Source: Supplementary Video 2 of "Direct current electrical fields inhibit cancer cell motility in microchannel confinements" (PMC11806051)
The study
The authors built a chip in which two reservoirs are joined by an array of PDMS microchannels on glass, 11 µm high and 3 to 11 µm wide, coated with collagen type I. They film MDA-MB-231 human breast cancer cells with and without direct current electrical fields.

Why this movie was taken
It is one of two example movies of cells at channels of different width. The caption gives no details; from the text and the thin channels in the frames this is probably the 3 µm width. Whether a field was applied is not stated; probably none. Cells were seeded on one side of the array and left to adhere for 2 h before the experiment. Phase contrast, 10x objective, no fluorescent marker. The channels run horizontally between the left and right reservoirs. The printed clock runs from 0 to 24 h over 145 frames, so about 10 min apart. Scale bar 100 µm.

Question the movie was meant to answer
How do the cells behave at and inside channels of this width over a day?

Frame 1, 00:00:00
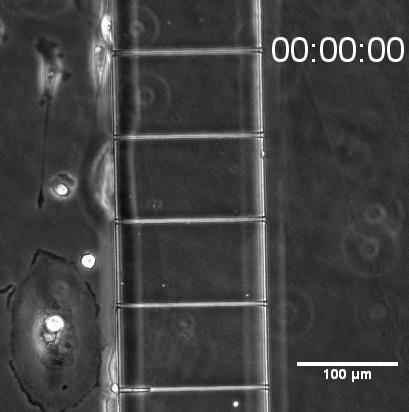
MDA-MB-231 cells are highly invasive, mesenchymal-like breast cancer cells that crawl by actin-driven protrusion, integrin adhesion to collagen and actomyosin contraction at the rear. Here they face five visible channels, each about 150 µm long, joining their reservoir to one that looks empty of cells. PDMS cannot be digested, so a cell can pass only by deforming. Thin protrusions should fit a gap of about 3 µm easily; the nucleus, the largest and stiffest organelle, is known from other work to be the main obstacle. The movie therefore tests whether cells merely probe the channels or commit their whole bodies to them, and whether they cross.

After 2 h of adhesion, the cells are at mixed stages of attachment. One is exceptionally spread, about 90 µm across with dark, thin lamellar edges, and may be polyploid. Another is polarised, trailing a long thin process. Compact, phase-bright cells are rounded and weakly attached, dividing or dying; one frame cannot tell which. Several cells already lie along the entrance wall, perhaps guided by its edge. At the lowest channel, a dark segment reaches about 30 µm inward from a cell at the mouth, probably an early protrusion. The other four channels appear unoccupied.

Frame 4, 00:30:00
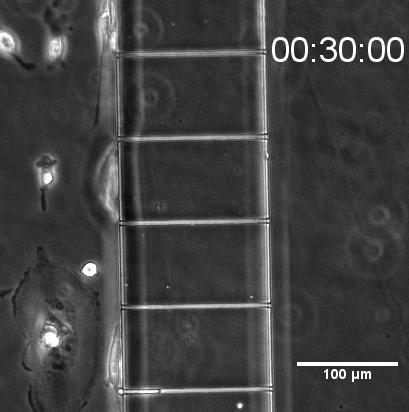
The cell at the lowest channel is extending a process into the confined space: its tip advances from about 30 to 37 µm inside over half an hour, in small steps each frame. This progressive extension supports the earlier reading of a protrusion, probably driven by actin assembly. Most of the cell still lies along the wall outside, where its body has lengthened, so whole-body entry is not established.

Elsewhere, front and rear are poorly coordinated in time. The polarised cell loses its roughly 100 µm tail within 20 minutes and its body becomes compact and phase-bright, then dark lamella reappears at its edge. Contraction probably broke adhesions or the tail itself; a dark remnant stays near the old tip, and the small rounded cell moves up to it. That small cell now extends a ruffled lamella, so it is alive and motile. Near the top channel, a wall-hugging cell moves past the mouth, dragging a tail, without entering. The giant cell's margin pulls inward locally.

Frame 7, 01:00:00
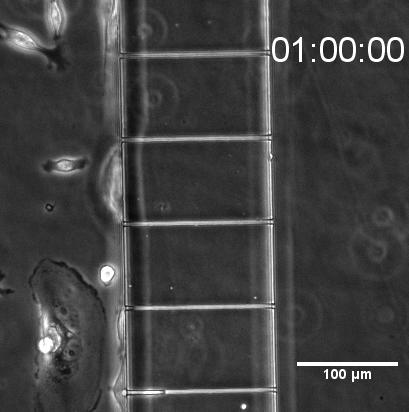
The cells are repolarising outside the channels while the one inserted process stalls: its tip stays about 37 µm past the mouth of the lowest channel, so protrusion there has probably come into balance with retraction or resistance. The long body I assigned to this cell was probably two cells end to end. It separates within 10 minutes into one at the mouth and one that rounds, then flattens along the wall just below the next channel; cytokinesis is less likely, as no mitotic rounding was seen.

The giant cell, until now spread on several sides, sheds its symmetry. Its far margin collapses between 00:40 and 00:50 into a smooth, phase-bright rear while the lamella facing the wall persists and edges forward, consistent with actomyosin contraction at the back. The small motile cell tears off its tail, leaves a fragment that rounds up, and respreads as a spindle pointing toward the wall. Near the top, a once-compact cell extends a broad lamella. No cell body has entered a channel.

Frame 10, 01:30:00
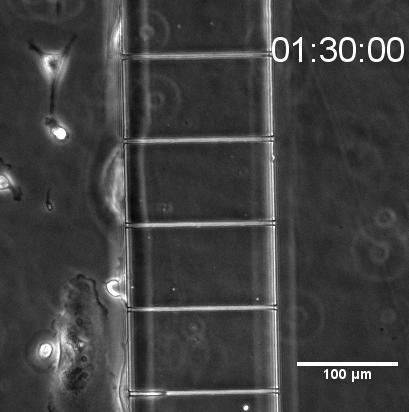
The cells keep changing shape and direction outside the channels, while the lowest confined process remains stalled about 37 µm inside, its cell's body still along the wall. Entry now looks limited by commitment of the cell body rather than access for a protrusion, though nothing here shows the nucleus resisting. The wall cell below the next channel up supports this: it slips a thin process about 14 µm into that mouth by 01:10, then withdraws it and moves past by 01:20. A rounded cell then reaches the wall beside it.

The small motile cell abandons its wall-directed axis. By 01:20 a thin strand joins it to its shed fragment, either a new process or a surviving tether; ten minutes later it is compact and about 30 µm away, perhaps helped by release of tension. It now meets a long process from the upper cell, which rounded up at 01:10 and respread with three arms, without visibly dividing.

The giant cell's rear advances roughly 20 µm, but its wall-facing lamella collapses after 01:20, so it contracts more than it migrates. The bright round body at its rear, now separate, was probably another cell.

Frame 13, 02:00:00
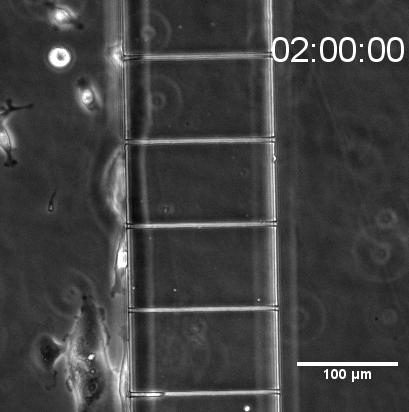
Another cell is now probing a channel. The wall cell near the top had earlier passed the mouth; now its bright body gathers there and a thin dark process enters, just visible at 01:50 and about 18 µm in by 02:00. This is probably actin-driven, and faster than the lowest process, which slips back slightly to about 35 µm. Both cell bodies remain outside.

The three-armed cell withdraws all its arms by 01:40 and stays a smooth sphere for at least 20 minutes. Mitotic rounding is plausible, but it rounded once before without dividing. The small motile cell covers about 45 µm, rounding and re-elongating as it goes.

The bright round body behind the giant cell was alive: it flattens by 01:40, then joins the giant's margin by a broad neck. Whether this is cell contact or one continuous cell is unclear. The giant cell meanwhile narrows, its upper end retracting about 20 µm. The cell below the middle channel climbs the wall, trailing a tail.

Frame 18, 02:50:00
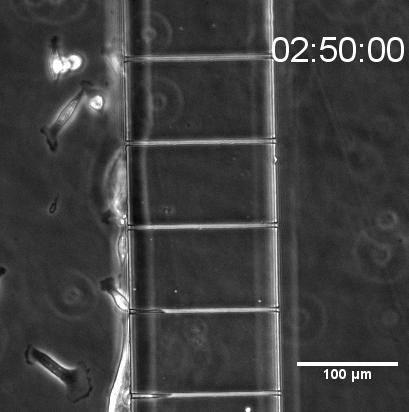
A further channel is now being probed: a cell reaches the mouth of the second-lowest channel by 02:30, apparently climbing the wall from below, and its process is about 34 µm inside by 02:50, though its body remains outside with an arm still in the reservoir. The lowest process is dynamic rather than fixed. It draws back to about 29 µm by 02:20 as the wall cell beside it leaves and the giant cell spreads over that mouth, then regrows as a thin dark tip to about 41 µm by 02:50, so which cell owns it is uncertain. The top process is no longer evident, probably retracted, so probing is reversible.

The giant cell pulls away from its dark neighbour by 02:30, confirming two cells, then stretches along the wall, probably switching from broad spreading to edge-guided adhesion. The neighbour crawls off with a fan-shaped lamella.

The sphere becomes part of a bright cluster as the upper cell arrives, so contact could mimic division. A newcomer rounds, then respreads as a spindle, while the cell it meets rounds again.

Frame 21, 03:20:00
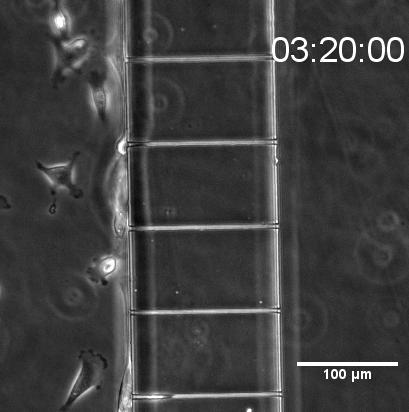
The second-lowest channel loses its process while another channel gains one, so probing depends on where a cell anchors outside. The confined process is still there at 03:00 but gone by 03:10, as its cell pulls off the mouth. By 03:20 that cell is a rounded body with a ruffled lamella, about 45 µm up the entrance wall. Withdrawal in step with its departure suggests it owned the process, and probably reflects lost adhesion plus actomyosin contraction.

At the second channel from the top, the wall cell below reaches the mouth; a bright body then bulges there with a dark process about 20 µm inside, all within 10 minutes. The lowest process stays near 40 µm, though its segment looks fuller, perhaps from cytoplasm flowing in. No body has entered.

In the reservoir, the spindle cell travels about 60 µm, rounding before respreading with several arms. The fan-shaped cell drops its tail and builds a new front facing up the wall. The cluster separates and partly respreads, without clear division.

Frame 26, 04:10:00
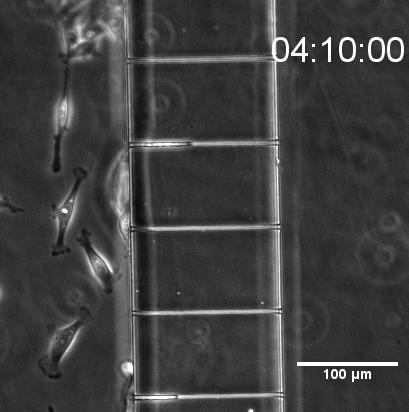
A cell appears to have committed its whole body to a channel for the first time in view. At the second channel from the top, its leading tip advances from about 20 to 60 µm inside, mostly before 04:00, then slows. The bright body at the mouth shrinks steadily as the confined segment lengthens and fills, and is gone by 04:00. Tip advance with rear emptying suggests protrusion coupled to actomyosin contraction at the back. The nucleus has probably squeezed in too, but cannot be resolved. The entrant is the wall cell that had just come up from below, across the dome-shaped bright structure on the wall between the second and third channels. That dome keeps its outline as the cell leaves it, so it is not the entrant's body, and may not be a cell at all.

The lowest process gains barely 2 to 3 µm, so reaching in does not ensure entry. The giant cell, thinned along the wall beside that mouth, is out of view by 04:00. A rounded body appears beside the mouth at 04:10, of unclear origin.

In the reservoir, the fan-shaped cell withdraws its tail by 03:40, then rebuilds a lamella on the opposite side by 04:00, reversing polarity. The many-armed cell rounds at 03:40 and respreads as a long spindle without dividing.

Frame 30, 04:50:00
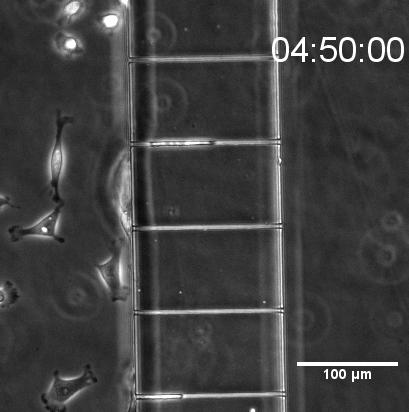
The cell in the second channel from the top is now migrating as a fully confined body, confirming entry rather than a long probe. Its tip advances from about 60 to 81 µm inside, slowing slightly, while its rear releases the mouth and by 04:50 lies about 19 µm in. Front and rear now advance at similar overall rates, near 0.5 µm/min, so the cell keeps a length of about 60 µm, consistent with forward protrusion coupled to rear contraction and adhesion release. In MDA-MB-231 cells in 3 µm channels, water and ion flux through NHE1 at the front and SWELL1 at the rear also help drive such movement (PMC9576788); phase contrast cannot separate the two. The nucleus must be inside unless this is a shed fragment, which sustained migration makes less likely. The lowest process gains only about 3 µm.

In the reservoir, the spindle cell loses its long tail by 04:20 and its body moves nearly 50 µm, then regrows a rear process and stalls on meeting its neighbour, perhaps because opposing fronts balance. The upper cluster disperses into rounded cells, without a visible cleavage furrow.

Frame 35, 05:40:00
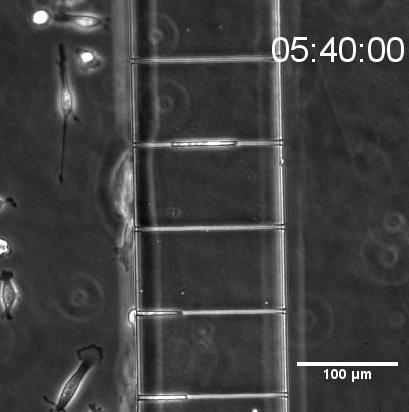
A second cell is now committing to a channel, and it is the one that probed this same channel before 03:10 and pulled off. After wandering beside the wall as a spindle and a rounded cell, it elongates and crawls back down the entrance edge; its body reaches the second-lowest mouth by 05:20. A new process then runs inward from about 12 to 45 µm by 05:40, while the bright bulb outside shrinks, probably as protrusion and rear contraction feed cytoplasm inward. A withdrawn probe therefore does not rule out later entry by the same cell. Its nucleus cannot be located. This far outpaces the lowest process, which gains only about 3 µm, so channel size alone does not set entry speed.

The fully confined cell keeps crawling at about 0.4 µm/min, its front now about 102 µm inside and its rear 38 µm, holding a nearly constant length: steady, persistent migration.

In the reservoir, the spindle and its neighbour part after touching, the spindle's body travelling about 60 µm away while its tail stays anchored. This resembles contact inhibition of locomotion, so the earlier stall was temporary. A cell at the middle mouth, below the dome, spreads a ruffled lamella down the wall.

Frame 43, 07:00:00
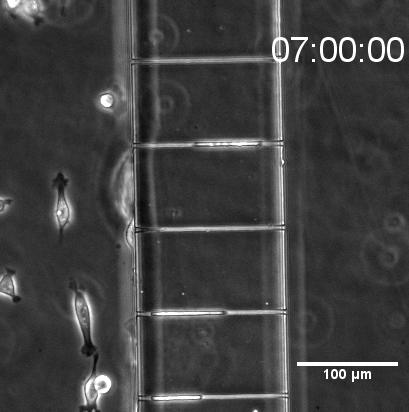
Three cells now occupy channels with their whole bodies. In the second-lowest channel, the entrant's outside bulb is gone by about 06:10; its front then reaches about 88 µm and its rear 14 µm inside. Its progress, roughly 0.5 µm/min, fits protrusion coupled to rear contraction. In the lowest channel, what began as a process is now a segment about 50 µm long whose rear has left the mouth, so a cell probably filled the channel slowly and only late released its rear anchor. The first entrant slows to about 0.3 µm/min, front near 126 µm, its length maintained. None has exited.

The cell at the middle mouth withdraws its lamella by 06:20 and sends a thin dark process about 25 µm into that channel by 06:40, while its body stays outside: another probe.

In the reservoir, the spindle's tail is gone by 06:10, leaving a remnant at its tip. A newcomer becomes three-armed and extends an arm onto that spot by 07:00, perhaps taking it up. Another cell crawls with a broad lamella, then rounds near the wall; division is not evident.

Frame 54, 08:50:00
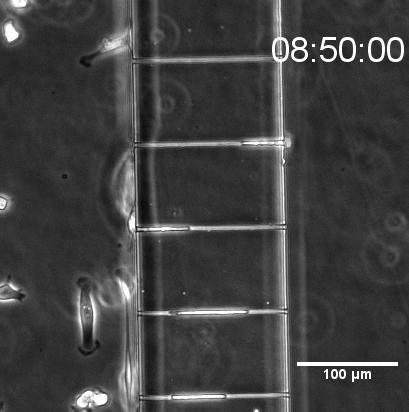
The leading cell is beginning to leave its channel: the first entrant reaches the exit by about 08:00, and by 08:50 a small bulge protrudes beyond it. Its rear keeps advancing, from about 60 to 105 µm inside, so the confined body shortens, probably because the front pauses at the exit while rear contraction continues. Exit is not complete. The lowest cell keeps its slow pace, about 0.2 µm/min. The second-lowest cell pushes its front to about 115 µm by 08:20, then slips back a few micrometres at both ends, so its polarity is less persistent.

The middle channel's probe is largely withdrawn by 08:10; then a new process runs about 30 µm in by 08:30 and 52 µm by 08:50, with a bright body still at the mouth. The rounded cell near the wall had spread, slid past the second mouth and across the dome, and reached this mouth at 08:10. Either it or the cell already there could be the owner; the arrival just before entry favours the newcomer.

In the reservoir, one spindle crawls about 155 µm in 70 minutes, shedding a fragment, then anchors at the wall. Its lower neighbour grows lamellae at both ends, collapses to one, then restores both, consistent with competing fronts.

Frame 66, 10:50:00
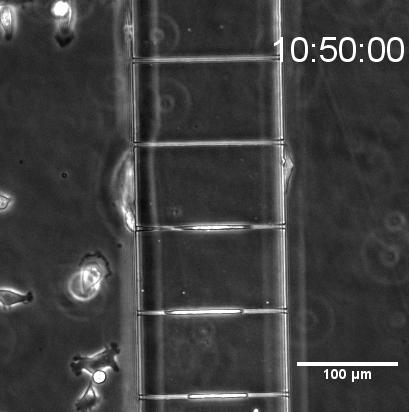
The first entrant completes the crossing, showing that an MDA-MB-231 cell can pass its whole body, and almost certainly its nucleus, through this confinement. Its last 40 µm or so leave the channel by 09:10, at roughly 2 µm/min, far faster than its earlier crawl, probably because rear contraction empties cytoplasm into unconfined space. It bulges at the exit, flattens by 09:30, then slides along the far wall, so it emerges alive and motile.

In the middle channel, the fourth cell's front advances from about 52 to 113 µm. Its thick body is now inside. A thin structure still runs back to the mouth, either its tail or a process from behind, and the bulb there persists, so that bulb is probably another cell. The lowest cell gains about 20 µm, but its neighbour above drifts back about 6 µm, so confined movement can stall or slightly reverse.

In the reservoir, the two-ended cell resolves into one broad lamella by 10:50, as an out-of-focus rounded cell, probably loosely attached, shifts across it.

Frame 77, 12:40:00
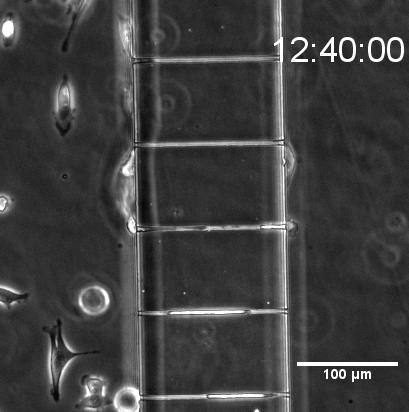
A second cell is beginning to exit. In the middle channel the bright body reaches the far end by about 12:20, and by 12:40 a small bulge emerges. A thin dark strand with a distinct tip near the 70 µm mark still runs back to the mouth; it may be the exiting cell's stretched tail or another process following from the bulb there.

The lowest cell advances about 19 µm, keeping its body length, and now sends a thin dark tip nearly to the exit, so protrusion precedes the bulkier body. Its upper neighbour moves about 10 µm forward by about 11:50, then slips most of the way back, swinging rather than migrating. In the top channel, a new process is nearly 20 µm in by 12:40. The first cell to cross stays spread on the far wall.

In the reservoir, the broad-lamella cell slips from beneath the rounded one, elongates, snaps its rear forward by 11:40, rounds briefly, reaches the wall at the dome and climbs to just below the second channel by 12:40. The sphere stays undivided and does not respread. Its lower neighbour becomes T-shaped, then loses its wall-facing lamella, probably as competing fronts resolve. A large rounded cell reaches the lowest mouth, perhaps mitotic or loosely attached.

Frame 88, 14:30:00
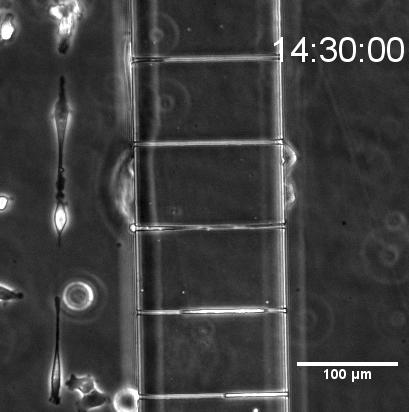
A second cell completes its crossing, so passage through this confinement is repeatable. The exiting cell in the middle channel is outside by about 13:20, then spreads along the far wall until it meets the first crosser; both stay close together, rounded into humps by 14:30. The dark strand not only remains in the channel but lengthens toward the exit, which favours a following cell's process over a shed tail. The bulb at its mouth shrinks, perhaps feeding cytoplasm inward.

The lowest cell brings its front to the exit while its rear advances about 17 µm, but has not emerged. Its upper neighbour gains 15 to 20 µm at the front and about 12 µm at the rear, lengthening slightly. The top channel is probed twice: a process reaches about 38 µm at 13:00 and is gone by 13:20, then another grows from 14:10 to about 30 µm.

In the reservoir, the "T-shaped cell" was probably two overlapping cells: a compact cell separates by 13:20 without visible mitotic rounding and travels at roughly 1 µm/min, far faster than the confined cells, to meet the lengthening upper spindle. The cell left behind drops its wall-directed arm and becomes bipolar.

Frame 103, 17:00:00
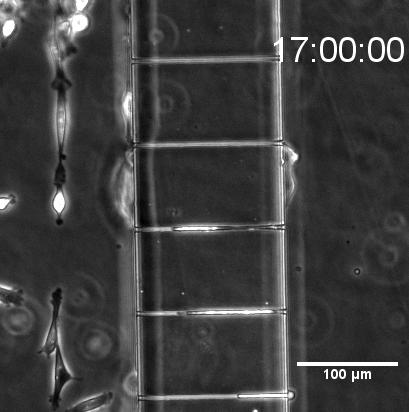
A fifth cell has moved its whole body into a channel. In the middle channel, the mouth bulb empties inward by 15:00, and the cell's rear lies about 25 µm inside by 15:40, then only about 35 µm by 17:00. A thin process runs ahead to near the exit, so the lingering strand was probably this cell's leading process. The body seems to follow a path its protrusion had long held, probably drawn in by contraction.

The lowest cell begins exiting: a small bulge emerges as its rear advances about 12 µm. Its upper neighbour gains about 10 µm until 15:40, then stops short of the exit, and a thin rear end starts creeping back toward the entrance. The top channel shows the opposite outcome: the process reaches roughly 65 µm by 15:20, briefly filling with brighter cytoplasm, then vanishes by 16:10, and its probable owner compacts on the wall, so even deep probing is reversible.

In the reservoir, the lone sphere becomes two that drift apart. Each looks as wide as the original, about 30 µm, so a second floating cell has more likely arrived than a division occurred, although defocus blurs size. A compact cell joins the bipolar one.

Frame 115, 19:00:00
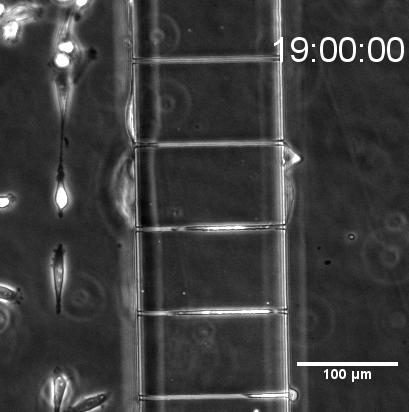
The three confined cells remain inside but behave differently, so this confinement does not impose one pace. In the middle channel, the thick body advances about 25 µm at both ends, behind a process already near the exit. The second-lowest cell keeps its front almost fixed while its rear end reaches 10 µm or more back toward the entrance, probably weakened polarity or renewed rear protrusion. The lowest cell's rear gains under 10 µm and its exit bulge enlarges only slightly, far slower than the first crosser's release.

At the second channel from the top, a process of about 20 µm appears by 17:20, is largely withdrawn at 18:00, and returns by 18:40. The wall cell stretching down to the mouth is its probable owner, though a small cell at the top of the dome also abuts it.

In the reservoir, a bright sphere about 16 µm across becomes lobed at 18:00 and is two touching spheres of about 12 µm by 18:20. Together they have roughly the volume of the first, so this is probably a cell division, with the furrow itself falling between frames. The upper spindle and its compact neighbour part, then meet again, so contact repulsion is temporary.

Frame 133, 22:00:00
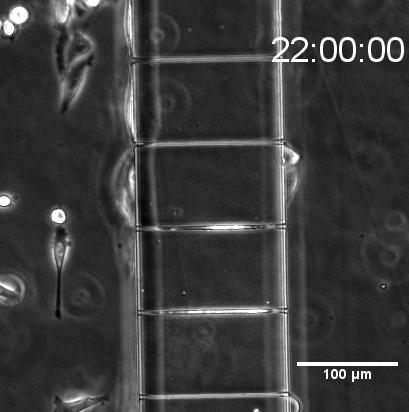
A third cell completes the crossing. The lowest cell still has about 45 µm of its body confined at 19:00, but its thick body runs out of the channel by about 20:00 while the exit bulge enlarges, and it then spreads along the far wall; a thin tail in the last 15 to 20 µm lingers until nearly 22:00. After hours of near-stalling, this late release resembles the first crosser's, though slower, and probably reflects rear detachment and contraction once enough of the body is outside. The middle cell moves forward about 10 µm by 20:00, then slides back by a similar amount, while a thin rear process grows about 25 µm back toward the entrance. Its lower neighbour keeps its front fixed while its own rear end extends about 10 µm the same way, so both remaining cells are now weakly polarised.

In the reservoir, the two equal spheres flatten into the spread cluster by 20:00, which fits daughters respreading, though their identities blur. The compact cell's long strand to the upper cells thins, beads and is lost by 20:30; the cell becomes a spindle, then rounds beside the bipolar cell. Mitotic rounding is possible, but no division follows by 22:00.

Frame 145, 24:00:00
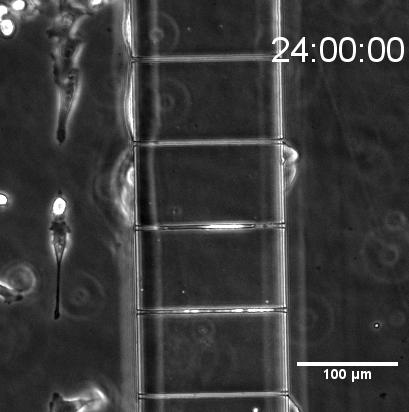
The movie ends with three cells across and two still confined, so passage through this width is possible but neither quick nor assured. The middle cell makes little net progress, its thick body holding its position. The second-lowest cell keeps its front fixed, but from about 23:10 its continuous bright body breaks into separate bright segments. Its cytoplasm has probably redistributed into swellings joined by thinner stretches; early fragmentation or death cannot be excluded. Meanwhile processes still probe the top two channels to about 20 to 25 µm, without a body following.

The third crosser slides along the far wall away from its exit, so it remains motile, while the first two stay together. An out-of-focus rounded cell drifts across the upper end of the dome from 22:40, so the ring seen there is a loosely attached or floating cell, not entry behaviour.

In the reservoir, the rounded cell beside the bipolar one becomes oval and extends a small dark process by 23:20 without dividing, weakening the mitotic reading. The upper spindle pushes a dark, club-shaped lamella about 30 µm down and loses its opposite arm by 24:00, consistent with polarity consolidating toward one front.

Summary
MDA-MB-231 cells crawl by protruding at the front, adhering to collagen, and contracting and releasing the rear. Outside the channels they repeatedly lost polarity, rounded and respread, and many moved along the entrance wall. Thin processes entered first and often withdrew; one cell probed the second-lowest channel, pulled off by 03:10 and entered the same channel after 05:20. The first whole-body entry, at the second channel from the top, began near 03:20 and was complete inside by about 04:30. That cell kept a length of about 60 to 70 µm, crawled at about 0.3 to 0.5 µm/min and left by about 09:10. A second cell crossed the middle channel by 13:20, and a third crossed the lowest by about 20:00, its thin tail following later. Two more were still confined at 24:00.

The dome-shaped structure on the wall between the second and third channels keeps its outline and texture for 24 h while cells slide across it, so it is probably not a migrating cell. The broadly spread giant cell lower in the reservoir is a different object; it leaves view beside the lowest mouth by about 04:00.

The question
Cells at these channels hesitate, probe, sometimes commit and sometimes cross. Five bodies entered in view, three crossed and two did not. The 02:50 frame shows reversible probing, 05:40 a fully confined cell beside cells still entering, 14:30 two crossers on the far wall, and 24:00 the two cells still inside. Inside, cells become thin and elongated, and their behaviour ranges from steady crawling to stalling and swinging back and forth for hours.

The movie answers the question partly. Behaviour is clear, but the numbers are small, some identities are inferred, and nuclei are not visible. The width and field conditions are unconfirmed. The companion movie shows wider channels with cells already inside at its start, so it is not a matched comparison, and this movie alone cannot show what width itself causes.

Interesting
1. Exit sped up late in the first and third crossers: the first released its last 45 µm at about 2 µm/min, and the third's rear, after hours near 0.1 µm/min, moved at almost 1 µm/min. Stored contractility could trigger rear release; in fibrosarcoma cells, recoil of the squeezed nucleus after a pore also gives a speed burst (PMC6627020). I am confident of the speed change, not the cause. Labelling nuclei and myosin, and inhibiting ROCK, would test this.

2. Both cells left inside lost clear direction. The second-lowest reversed by about 10 µm twice, stalled about 15 µm short of the exit from 15:40, let its rear drift back, and broke into bright segments after about 23:10. The middle cell stopped near 20:00 and grew a process back toward the entrance. This could mean lost polarity, nuclear deformation or, for the first, early death. In tapered channels most MDA-MB-231 cells permeated but some turned back (PMC3112217). The stall is clear; the explanation is a guess. Longer filming with nuclear, membrane and viability markers would separate these.

3. Long protrusions did not predict entry: the top channel's process reached about 65 µm, then vanished by 16:10, whereas the middle channel's follower entered where a strand had persisted. Body commitment may be a separate step, perhaps set by the nucleus or adhesion. I am moderately sure. Tracking many labelled cells, with lamin A/C knockdown, would test it.

